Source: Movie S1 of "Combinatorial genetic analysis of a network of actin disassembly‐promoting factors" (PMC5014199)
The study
The authors delete genes for actin disassembly factors, singly and in combination, in budding yeast (Saccharomyces cerevisiae), and test the effects on growth, actin organization and endocytosis.

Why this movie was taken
It is the otherwise wild-type reference for the two-colour imaging of cortical actin patches, which are sites of endocytosis. Green is Arc15-GFP, a subunit of the Arp2/3 complex, used as a proxy for branched actin. Red is Cof1-mRFP (cofilin), expressed from a low-copy plasmid in cells that also keep their normal COF1 gene; plasmid loss can leave some cells with little red signal. Live log-phase cells on an agarose pad, spinning-disc confocal, single merged view, no labels. Frames are 0.5 s apart (226 frames, about 113 s in total). Some mRFP signal bleeds into the green channel, and the authors allow for photobleaching in their analysis. No scale bar is visible in the movie frames.

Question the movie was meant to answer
In wild-type cells, when do the Arp2/3 marker and cofilin appear at and leave individual cortical patches, relative to each other, and how long does each stay?

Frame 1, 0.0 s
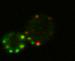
In budding yeast, each cortical actin patch is an endocytic site. Arp2/3 complex, recruited to the coat, nucleates a branched actin network that helps bend the plasma membrane inward against turgor. The vesicle then pinches off and carries its actin inward. Cofilin prefers aged, ADP-bound filaments, so in earlier work it joins after assembly has begun and helps dismantle the network, recycling actin and Arp2/3. The movie tests that order in otherwise wild-type cells: Arc15-GFP reports Arp2/3 and, by proxy, branched actin, while Cof1-mRFP reports cofilin.

Endocytosis is already under way and unsynchronised. One small, rounded cell or bud carries about six bright patches around its rim. The neighbour, about a third wider, has a similar number, mostly dimmer; this could be a mother and its bud, but no neck is resolved. Most patches on the small cell are dominated by Arc15, and the two facing the neighbour show more cofilin signal alongside it. On the neighbour's own cortex facing the small cell, an Arc15-rich spot lies beside a strongly cofilin-rich one, probably a young patch and a late one. A single frame cannot establish age, and uneven plasmid expression, mRFP bleed-through and colour smearing between close patches also affect the balance. The diffuse Arc15 haze is probably the cytosolic pool feeding new patches.

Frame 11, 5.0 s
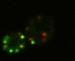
Individual patches now show opposite ends of the endocytic cycle. On the neighbour's cortex facing the small cell, one patch goes from Arc15-weighted to cofilin-weighted by about 2 s and then dims, as expected if Arp2/3 leaves while cofilin lingers on ageing filaments. Beside it, the Arc15-rich spot holds its position and nearly doubles in brightness by 5 s with little cofilin of its own, which supports the guess that it was young and still assembling its branched network.

The cofilin-rich spot nearly vanishes at 1 s but returns at 2 and 3 s, each time a little further along the neighbour's edge. At 5 s a strong cofilin signal lies well inside the neighbour, with a weaker one behind it. The simplest reading is one cofilin-rich body leaving the cortex while passing in and out of focus, not a patch dismantled within a second, though continuity through the dim frames is not certain.

Around the small cell's rim most patches persist. On the side away from the neighbour, Arc15 flares at 1.5 s, dims, and a spot appears deeper along the same side by 2.5 s before fading, possibly one internalised patch on the move.

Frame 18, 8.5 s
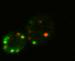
The clearest event is a patch ending. On the small cell's rim facing the neighbour, the lower patch with mixed Arc15 and cofilin signal brightens at 5.5 s, dims by 6 s and is gone by 6.5 s. Arc15 is still visible as it fades, so this patch shows no cofilin-only phase: the network and its cofilin probably disperse almost together, although departure from focus could look similar. By contrast, beside the steady mixed patch above it, a site first visible at 3.5 s with both markers becomes clearly cofilin-weighted from 5.5 to 8.5 s as it shifts along the rim, probably a late patch whose filaments are heavily decorated.

In the neighbour, a faint, cofilin-tinged spot moves inward from the far edge between 5 and 6 s, then stalls, as expected of a vesicle carrying its actin away after scission. A new, still faint site appears on another part of its cortex by about 7.5-8 s.

The Arc15-rich spot on the neighbour's near-side cortex persists with little cofilin, suggesting that Arp2/3 can accumulate well before cofilin. The cofilin-rich spot, now well inside the neighbour, dims at 6 s and recovers by 6.5 s in nearly the same place, probably through focus. Its interior position does not fit an ordinary cortical patch.

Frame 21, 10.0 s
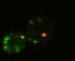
Several patches reach the end of their life almost together, by different routes. On the small cell's rim, the cofilin-weighted patch above the steady mixed one slips inward as it fades between 8.5 and 9.5 s, as expected of a released vesicle whose ageing actin coat is being severed and stripped. The brighter of two patches on the opposite rim instead slides toward its neighbour by 9 s and is no longer separate at 9.5 s. It stays Arc15-weighted to the last, so it either dispersed without a cofilin-only phase, left focus or merged.

The long-lived Arc15-rich spot on the neighbour's near-side cortex finally dims, looks more mixed at 9.5 s and drifts slightly into the neighbour. That fits the end of assembly and the start of internalisation, with cofilin probably joining late. Elsewhere on the neighbour's cortex, the newly appeared site gains Arc15 in place, an assembling network.

The cofilin-rich spot inside the neighbour barely moves. Its marker balance fluctuates from frame to frame, as it did earlier, so the changes say little about a second patch.

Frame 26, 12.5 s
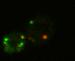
The Arc15-rich spot on the neighbour's near-side cortex now completes the sequence this movie was meant to test. It stays Arc15-weighted at 10 s, carries the two markers about equally by 11 s, then moves toward the faint cofilin-weighted remnant and fades to a trace by 12.5 s. Cofilin therefore becomes prominent only near the end of more than 10 s of Arc15 signal, probably binding aged filaments as the network internalises and comes apart. Loss from focus may add to the fading, and colour may smear in from the strong cofilin spot nearby.

On the small cell's rim facing the neighbour, Arc15 gathers from 10.5 s and forms a distinct bright patch by 11.5 s with little cofilin, consistent with a newly nucleating branched network. On the opposite rim, the lowest patch fades while the upper one becomes brighter and more compact.

The neighbour's newer site, first faint near 8 s, grows steadily and in place into a compact Arc15-weighted patch, gradual enough to be Arp2/3 assembly and not a focus jump. The cofilin-rich spot inside the neighbour wanders a little and dims by 12.5 s.

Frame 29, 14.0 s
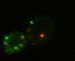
Endocytic sites in the small cell keep turning over. On its rim facing the neighbour, the recently assembled Arc15 patch dims between 12.5 and 13.5 s. Meanwhile, a compact Arc15-weighted patch forms further along the rim, away from the steady mixed patch, and is brightest at 13.5 s. The older site is distinct again at 14 s, so two networks probably coexist. The newer one may be fresh Arp2/3 assembly or the faint shoulder beside the older patch at 12.5 s, moved along the rim.

The cofilin-rich spot in the neighbour nearly vanishes at 13 s, then returns by 13.5 s and by 14 s lies closer to the cell's centre than to its edge. Such a rapid return suggests a focus excursion rather than disassembly and rebuilding, like the earlier losses. Inward travel fits an internalised vesicle. However, if this is one object, about 14 s of cofilin dominance is long for terminal disassembly, so clustered vesicles, cofilin on an endosome or a Cof1-mRFP aggregate are possible.

The neighbour's newer cortical site keeps gaining Arc15 without moving.

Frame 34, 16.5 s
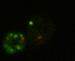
The small cell is starting new endocytic sites as older ones end. On the rim between its far side and the steady mixed patch, which was nearly quiet, two patches become distinct by 16-16.5 s, consistent with newly nucleated branched actin.

On the far side, the strong Arc15 patch fades within a second with no visible cofilin-only phase, while the patch beside it brightens, then fades by 16.5 s. Network loss, movement or focus could each contribute. The two neighbour-facing patches seen at 14 s also dim, and Arc15 flares between their sites at 15.5-16 s, probably a new assembly or the newer patch moving.

The steady mixed patch resolves into two, one Arc15-weighted and one cofilin-weighted by 16.5 s, so its steadiness may partly reflect overlapping sites of different ages.

The cofilin-rich spot inside the neighbour fades sharply at 16.5 s, but its earlier recovery means this may not be its end. The neighbour's cortical Arc15 patch reaches its brightest at 16.5 s, still in place, and its cofilin share is starting to rise: about 8 s of assembly before cofilin becomes noticeable.

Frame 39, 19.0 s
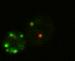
The neighbour's cortical patch now passes its peak: it dims from 17.5 to 19 s as its cofilin share keeps rising, and begins to shift position by 19 s, as expected when assembly slows, ageing filaments load cofilin and the vesicle is released.

On the small cell, of the two patches that formed by 16.5 s, the one nearer the steady mixed site is brightest and Arc15-rich at 17 s, looks more mixed at 17.5-18 s, then slips inward and falls to a trace by 19 s, probably a vesicle shedding its actin after scission. It already carried both markers at 16-16.5 s, so it does not clearly show Arc15 arriving first. Its partner becomes brighter, still Arc15-weighted. At the mixed site, the cofilin-weighted member disappears by 17.5 s while the Arc15-weighted one stays, supporting two overlapping sites.

On the far side, Arc15 condenses from haze into a strong patch within about 0.5 s at 18 s; rapid Arp2/3 assembly or entry into focus could both do this. The low neighbour-facing patch peaks at 17.5 s, then slides along the rim, still Arc15-weighted.

The cofilin-rich spot inside the neighbour nearly vanishes by 17.5 s but recovers strongly by 19 s close to its old position, further favouring focus excursions of a persistent aggregate or vesicle cluster over terminal disassembly.

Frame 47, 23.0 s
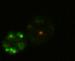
The neighbour's cortical patch now completes the clearest full cycle so far. First visible near 7.5-8 s, it built Arc15 to a peak at 16.5 s; since then it has dimmed while its cofilin share rose, carries both markers about equally by 20 s, is cofilin-weighted at 21-22.5 s as it drifts along the edge, and is almost gone at 23 s. That is roughly 15 s in all, with cofilin outlasting most of the Arc15 by about 2 s, as expected if Arp2/3 leaves a cofilin-decorated network that is then dismantled.

In the small cell, the far-side patch that condensed at 18 s ends faster. It stays Arc15-bright until about 21.5 s, then within a second collapses to a dim, mixed remnant at 22.5 s and a trace by 23 s. Arc15 seems to drop faster than cofilin, though focus loss could contribute, and the brief balance shifts at 19.5 and 21.5 s affect several patches together.

The partner of the previously internalised patch stays bright to 22-22.5 s and dims abruptly by 23 s. On the lower rim, Arc15 strengthens at the formerly weak patch, probably renewed assembly. The cofilin-rich spot moves toward the neighbour's centre and persists, again unlike terminal disassembly.

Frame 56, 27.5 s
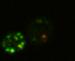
New branched actin networks are assembling on the small cell's rim facing the neighbour. Diffuse Arc15 there first condenses into a faint spot at the edge by 26 s, then resolves into two compact patches by 27.5 s. The deeper one suddenly becomes bright, with strong Arc15 and cofilin signals. Cofilin loading onto a network already several seconds old would fit, but so would a late patch entering focus; a single frame cannot decide.

Further along this rim, the long-bright patch weakens while the Arc15-weighted site beside it strengthens from 25 to 27 s, a hand-over between unsynchronised sites. A deeper spot, barely visible at 27 s, is distinct at 27.5 s and may be an internalised vesicle. On the lower rim, the middle patch loses its identity as its neighbour dims and then brightens, through renewed assembly or merging.

The cofilin-rich spot, close to the neighbour's centre at 23 s, moves outward again by 23.5-25.5 s, then nearly stops. A body that travels in and back out, keeping its cofilin for this long, is hard to reconcile with a single internalising patch losing its actin; motion of a persistent vesicle cluster, endosome or aggregate fits better.

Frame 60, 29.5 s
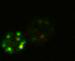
Late patches on the small cell again suggest that Arc15 leaves before cofilin. The deeper spot seen at 27.5 s, possibly internalised, loses most of its Arc15 signal by 29 s and leaves a faint cofilin-weighted trace, consistent with Arp2/3 leaving a cofilin-decorated network. The rim patch beside it nearly disappears at 28 s, returns, then fades inward toward this trace, probably a second released vesicle. The patch above them grows compact and stays Arc15-rich.

Lower on the neighbour-facing rim, the suddenly bright mixed patch persists for at least 2 s, moving slightly outward rather than inward. It carries abundant Arc15 and cofilin together, so network build-up and cofilin loading can overlap; a newer patch overlapping an older one could look the same. On the lower rim, the brighter Arc15 patch slides toward its fading partner, leaving one compact site by 29.5 s.

The neighbour's cofilin-rich spot fades and partly recovers, again favouring focus excursions.

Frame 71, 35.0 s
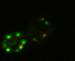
The small cell probably loses another late patch from inside. The internalising patch on its upper neighbour-facing side still carries both markers at 31 s, but by 31.5 s it is gone from its place and a faint cofilin-weighted trace lies slightly deeper. This fits a released vesicle whose remaining cofilin-decorated filaments are being dismantled. It is weak evidence, though: after 31.5 s the trace is barely stronger than the colour noise elsewhere in the cell, so how long cofilin outlasts Arp2/3 here cannot be read.

The far-side patch strengthens gradually and becomes Arc15-dominated, probably a new network. The lower-rim patch stays bright and Arc15-weighted to 35 s, with no clear cofilin loading yet.

The bright mixed patch stays at the rim and weakens slowly, having lasted at least 7.5 s. That makes a patch in its final seconds unlikely; overlapping sites remain possible. Beside it, an Arc15-rich patch becomes distinct.

Two patches become clearer at the neighbour's far end, and its cofilin-rich spot recovers, then dims.

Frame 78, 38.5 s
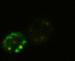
Three sites on the small cell's rim now pass into their late phase, two of them gaining cofilin share as Arc15 falls. The Arc15-rich patch above the bright mixed one becomes more mixed from 36 s and fades slowly, still traceable at 38.5 s. The lower-rim patch dims as it moves inward by 36 s, then stays as a compact, increasingly mixed spot, probably an internalised vesicle whose remaining actin is not yet stripped. Both fit Arp2/3 leaving networks whose older filaments are binding cofilin. The upper patch is bright at 35.5 s and a faint smear by 37 s, but stays Arc15-weighted as it goes.

The far-side patch likewise stays Arc15-bright until 38 s, then collapses within 0.5 s to a thin rim signal without a visible cofilin phase; focus loss could contribute.

Arc15 strengthens at the lowest neighbour-facing site, probably new assembly. The bright mixed patch beside it has lasted 11 s, further favouring overlapping sites. The cofilin-rich spot in the neighbour brightens, then nearly vanishes at 38 s, as before.

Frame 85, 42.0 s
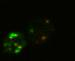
The small cell starts a strong burst of branched-actin assembly on its far side, where a patch had just collapsed. Thin Arc15 signal there resolves into three spots by 39 s, which stay modest until 40 s, then brighten into an Arc15-dominated cluster by 41-42 s. This gradual build-up with little cofilin fits several clustered sites recruiting Arp2/3 more than a focus jump, though the early regrouping may include remnants of the collapsed patch.

Older sites are ending. The lower-rim mixed patch persists to 41 s, then fades inward to a trace by 42 s, as expected of an internalised vesicle losing its actin. The waning patch above the bright mixed one disappears by 41 s. A small mixed, cofilin-tinged spot becomes distinct just inside the bright mixed patch at 42 s, possibly a released vesicle.

In the neighbour, Arc15 slowly gathers at the edge toward the small cell from about 40 s, probably a new site. Its cofilin-rich spot returns at 39 s, vanishes, and returns by 42 s.

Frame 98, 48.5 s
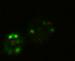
The neighbour now shows the endocytic sequence at staggered stages. At the edge toward the small cell, the site that appeared around 40 s strengthens in Arc15 to 44-45 s, then gains cofilin share by 48.5 s, consistent with cofilin loading about 5 s or more after Arp2/3 arrives. The far-end patch loses Arc15 and leaves a dim, cofilin-weighted remnant, while an Arc15-weighted patch builds slowly along the far edge from 43-44 s, probably a new network.

In the small cell, the bright mixed patch finally ends after about 16 s. It shifts inward at 43 s beside the deeper spot, and both are lost by 44 s, leaving a faint cofilin-tinged trace, as expected of released vesicles. The far-side cluster resolves into two compact patches by 47.5 s as its middle site dims; the survivors look more mixed, probably through cofilin loading.

The neighbour's cofilin-rich spot fades after 43 s and is undetectable from 46.5 s, but its earlier returns leave its fate open.

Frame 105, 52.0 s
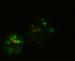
The neighbour's site facing the small cell now completes its cycle. It carries both markers until 50 s, loses much of its Arc15 by 51.5 s, and by 52 s leaves faint mixed to cofilin-weighted traces, one slightly inward. About 10 s of Arc15 ending in a cofilin-biased remnant fits a released vesicle whose network is being stripped. At the far edge, one patch instead becomes compact and strong by 51.5-52 s, with both markers present.

In the small cell, the far-side pair weakens, and by 52 s one Arc15-rich spot remains there. Well inside the outline, a cofilin-weighted spot, faint since 48.5 s, strengthens from 50 s, and it and its Arc15-weighted partner brighten sharply at 51.5 s, just as the rim patches dim. The cell's visible outline has also begun to shrink around a fixed centre since about 40 s, as it would if the focal plane were sliding from mid-cell toward the top or bottom. These patches are then probably ordinary sites on the upper or lower cortex, or internalised vesicles, coming into view. The abrupt rise is weak evidence for assembly or cofilin loading, and the rim losses cannot be timed as disassembly.

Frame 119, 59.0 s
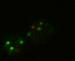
The small cell is retiring one set of endocytic sites while another comes into view. Of the patches revealed well inside its outline at 51.5 s, the cofilin-weighted one travels toward the far side and becomes more strongly cofilin-weighted by 53.5-55.5 s, perhaps meeting the fading Arc15 spot there, then drops to a trace within a second: probably a vesicle moving with cofilin-decorated actin after most Arp2/3 has left. Its Arc15-rich partner stays bright to 54.5 s, looks more mixed at 55.5 s, then shifts slightly, dims and is gone by 58 s, the expected order.

Meanwhile Arc15 builds at the far-side, lower-rim and neighbour-facing sites over several seconds. This gradual, Arc15-weighted rise suggests fresh Arp2/3 assembly, although slow refocusing could help. On the neighbour's cortex nearest the small cell, another Arc15 patch grows from about 55.5 s with almost no cofilin.

In the neighbour, the mixed traces give way to one spot at 53 s that is cofilin-weighted from 54.5 to 59 s. It stays close to the site that has just lost its Arc15, so it probably belongs there and not to the earlier wandering spot; several seconds of cofilin is long for simple stripping. Its far-end patch fades gradually.

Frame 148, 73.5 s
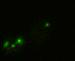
The small cell sustains branched-actin assembly on its neighbour-facing rim for longer than one patch normally lasts. Arc15 strengthens there to 64 s, spreads by 66 s and resolves into two spots by 68.5 s; the outer one wanes while the inner one remains Arc15-weighted to 73.5 s. Successive, overlapping sites are more likely than one persistent network.

On the lower rim, the Arc15-weighted patch gives way to two spots by 66 s. The outer, mixed one is lost by 73.5 s, probably an older network shedding actin, while the inner one persists and could be a new site or an internalised vesicle. The far-side patch elongates along the rim and later dims. The small cell now shows about three patches at a time and a clearly smaller outline than at the start, so the plane is probably cutting nearer its cap, where inner position no longer proves internalisation.

On the neighbour's cortex nearest the small cell, the Arc15 patch that began near 55.5 s fades after 64 s and is gone by 71 s, Arc15-dominated throughout. The neighbour's three spots weaken together by 61.5 s, so defocus may contribute. At its far end, a compact patch carrying both markers becomes strong by 68.5 s and persists.

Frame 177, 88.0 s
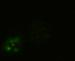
The neighbour's far-end patch gives one of the clearest endings in the movie. Arc15-bright in place since about 67 s, it loses most of its Arc15 between 76.5 and 78.5 s and moves inward by about a third of the cell's starting radius by 81 s, carrying the two markers about equally, before fading at 83 s. That fits a released vesicle whose branched network is coming apart while some cofilin remains.

In the small cell, Arc15 first appears as a shoulder beside the neighbour-facing patch by 76 s; by 78.5 s that patch is haze and the shoulder site is bright. More likely this is new assembly than movement, since the site barely shifts until 85 s. It stays Arc15-rich, gains at most a little cofilin share as it dims from 86 s, and is lost by 88.5 s, a life of roughly 10-12 s.

The spot beside it has stayed in place since about 66 s and regained Arc15 share at 78.5 s, so renewed or overlapping sites fit better than one internalised vesicle. The far-side patch fades by 81 s, and Arc15 builds nearby from 83 s, probably a new network. Dimming at 88 s includes bleaching and probably continued focal drift, since both cells' outlines keep shrinking.

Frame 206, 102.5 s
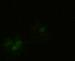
Two endocytic sites, one in each cell, now run nearly in parallel through assembly and loss. In the small cell, the inner part of the upper Arc15 haze condenses into a compact patch by 90.5 s, peaks at 93-95 s, dims at 97.5 s and is gone by 100 s, hardly moving. In the neighbour, a faint spot at 90.5 s becomes a bright Arc15-weighted patch by 93 s, peaks near 95.5 s and decays to a weak remnant by 102.5 s. Lives of roughly 10 s and at least 12 s fit one round of Arp2/3 assembly and disassembly each. Neither shows a cofilin-only phase, but the mRFP signal is by now so weak relative to Arc15 that this is uninformative.

The small cell's spot beside the former shoulder site is lost by about 89 s, and no reliable cofilin trace can be followed after it. The far-side patch fades after 93 s. The lower patch strengthens, then also fades.

Arc15 returns on the neighbour-facing rim from 97.5 s, probably at a new site. The small cell's outline is little more than half its starting radius, so the plane is probably near a cap and patches there are seen face-on, where inward movement is hidden.

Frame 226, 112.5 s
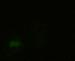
The small cell is still launching endocytic sites as the movie ends. On the lower rim, a patch brightest at 103 s fades by 104 s. Nearer the centre of the visible section, a weak Arc15 streak becomes a compact patch by 106 s, brightens until about 109 s and stays distinct at 111 s, probably one round of branched-actin assembly. Beside it, the neighbour-facing Arc15 haze condenses into a second spot by 111 s, a new site at a later start.

Both blur and dim together by 112.5 s, so defocus is as likely as disassembly and their lifetimes remain open. With only these two sites left near the centre of a shrunken section, the plane is probably just grazing the cell; fewer patches does not mean endocytosis has slowed. The neighbour's patch is gone by 104.5 s, ending a life of roughly 14 s.

Late in the movie, bleached mRFP makes missing cofilin uninformative. The earlier, brighter patches better support Arc15 arriving first, with cofilin prominent late and sometimes outlasting it.

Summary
Each cortical patch is an endocytic site where Arp2/3 nucleates branched actin that helps bend the membrane inward. Known biology predicts that cofilin then binds ageing filaments and helps dismantle the network, recycling its parts.

Both cells ran this cycle asynchronously, usually with more and brighter patches in the small cell. On the neighbour's cortex facing it, a site stayed Arc15-rich from 0 s, gained cofilin at 9.5-11 s, drifted and faded by 12.5 s. Another neighbour site ran through a whole life from about 7.5 to 23 s. A small-cell patch was cofilin-weighted from 5.5 to 8.5 s before slipping inward. Around 39-42 s, the small cell's far side built a new Arc15 cluster. Neighbour sites ran from about 40 to 52 s and from about 66 to 83 s, the second moving inward as its Arc15 fell. From about 40 s both outlines shrank around fixed centres, so the focal plane probably drifted from mid-cell toward a cap. The later drop in visible patches is therefore not evidence that endocytosis slowed. Assembly was still visible at 111 s; the last patches are unresolved.

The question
Partly. Arc15 usually became prominent first and cofilin late, and some patches ended cofilin-weighted. The best sequence is the isolated neighbour site at 7.5-23 s: Arc15 peaked at 16.5 s, the markers were about equal by 20 s, and cofilin dominated at 21-22.5 s. The sites at 0-12.5, 40-52 and 66-83 s agree, less cleanly.

Visible Arc15 phases often lasted roughly 10 s, with whole lives up to about 15 s. Cofilin outlasted most of the Arc15 by about 2 s in the best case; remnants at 52-59 and 78-83 s lasted longer, but one may be a separate object. Other patches, such as those at 5.5-6.5 s and 38-38.5 s, showed no cofilin-only phase. The small cell's mRFP signal relative to Arc15 fell by about two-thirds, so missing cofilin late means little, and compressed colour blurs the balance of close or dim patches. Exact arrival and lifetimes need separate channels, bleed-through and bleaching correction, and many tracked patches.

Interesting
1. A cofilin-rich spot recurred in the neighbour from 0 to about 45 s, sometimes vanishing and returning within a second. It started at the cortex, was deep inside by 5 s, came close to the cell's centre at 23 s and moved out again. I am fairly confident it is not one ordinary late patch, but unsure of its identity. It could be vesicles or an endosome carrying actin (yeast endocytic vesicles and early endosomes associate with actin cables, PMC4775215), or a Cof1-mRFP aggregate. Z-stacks, integrated Cof1 with another tag, Abp1 and FM4-64 could tell.

2. Some rim positions stayed active beyond one patch lifetime: the bright mixed site for about 16 s, and a neighbour-facing site from 59 to 73.5 s. This could mean endocytic hotspots; overlapping sites are likely, especially in a shrinking section, and true reuse is uncertain. Imaging Ede1 or Sla1 with Arc15 in TIRF would count separate initiations, and randomised positions would test clustering.

3. Cofilin share rose as patches began to move and dim, at 9.5-12.5, 19-22.5 and 77-81 s. Loading might follow internalisation or network age rather than a fixed delay. Confidence is low because only three tracks show it. Aligning many tracks to scission and perturbing Aip1 or coronin could test this.

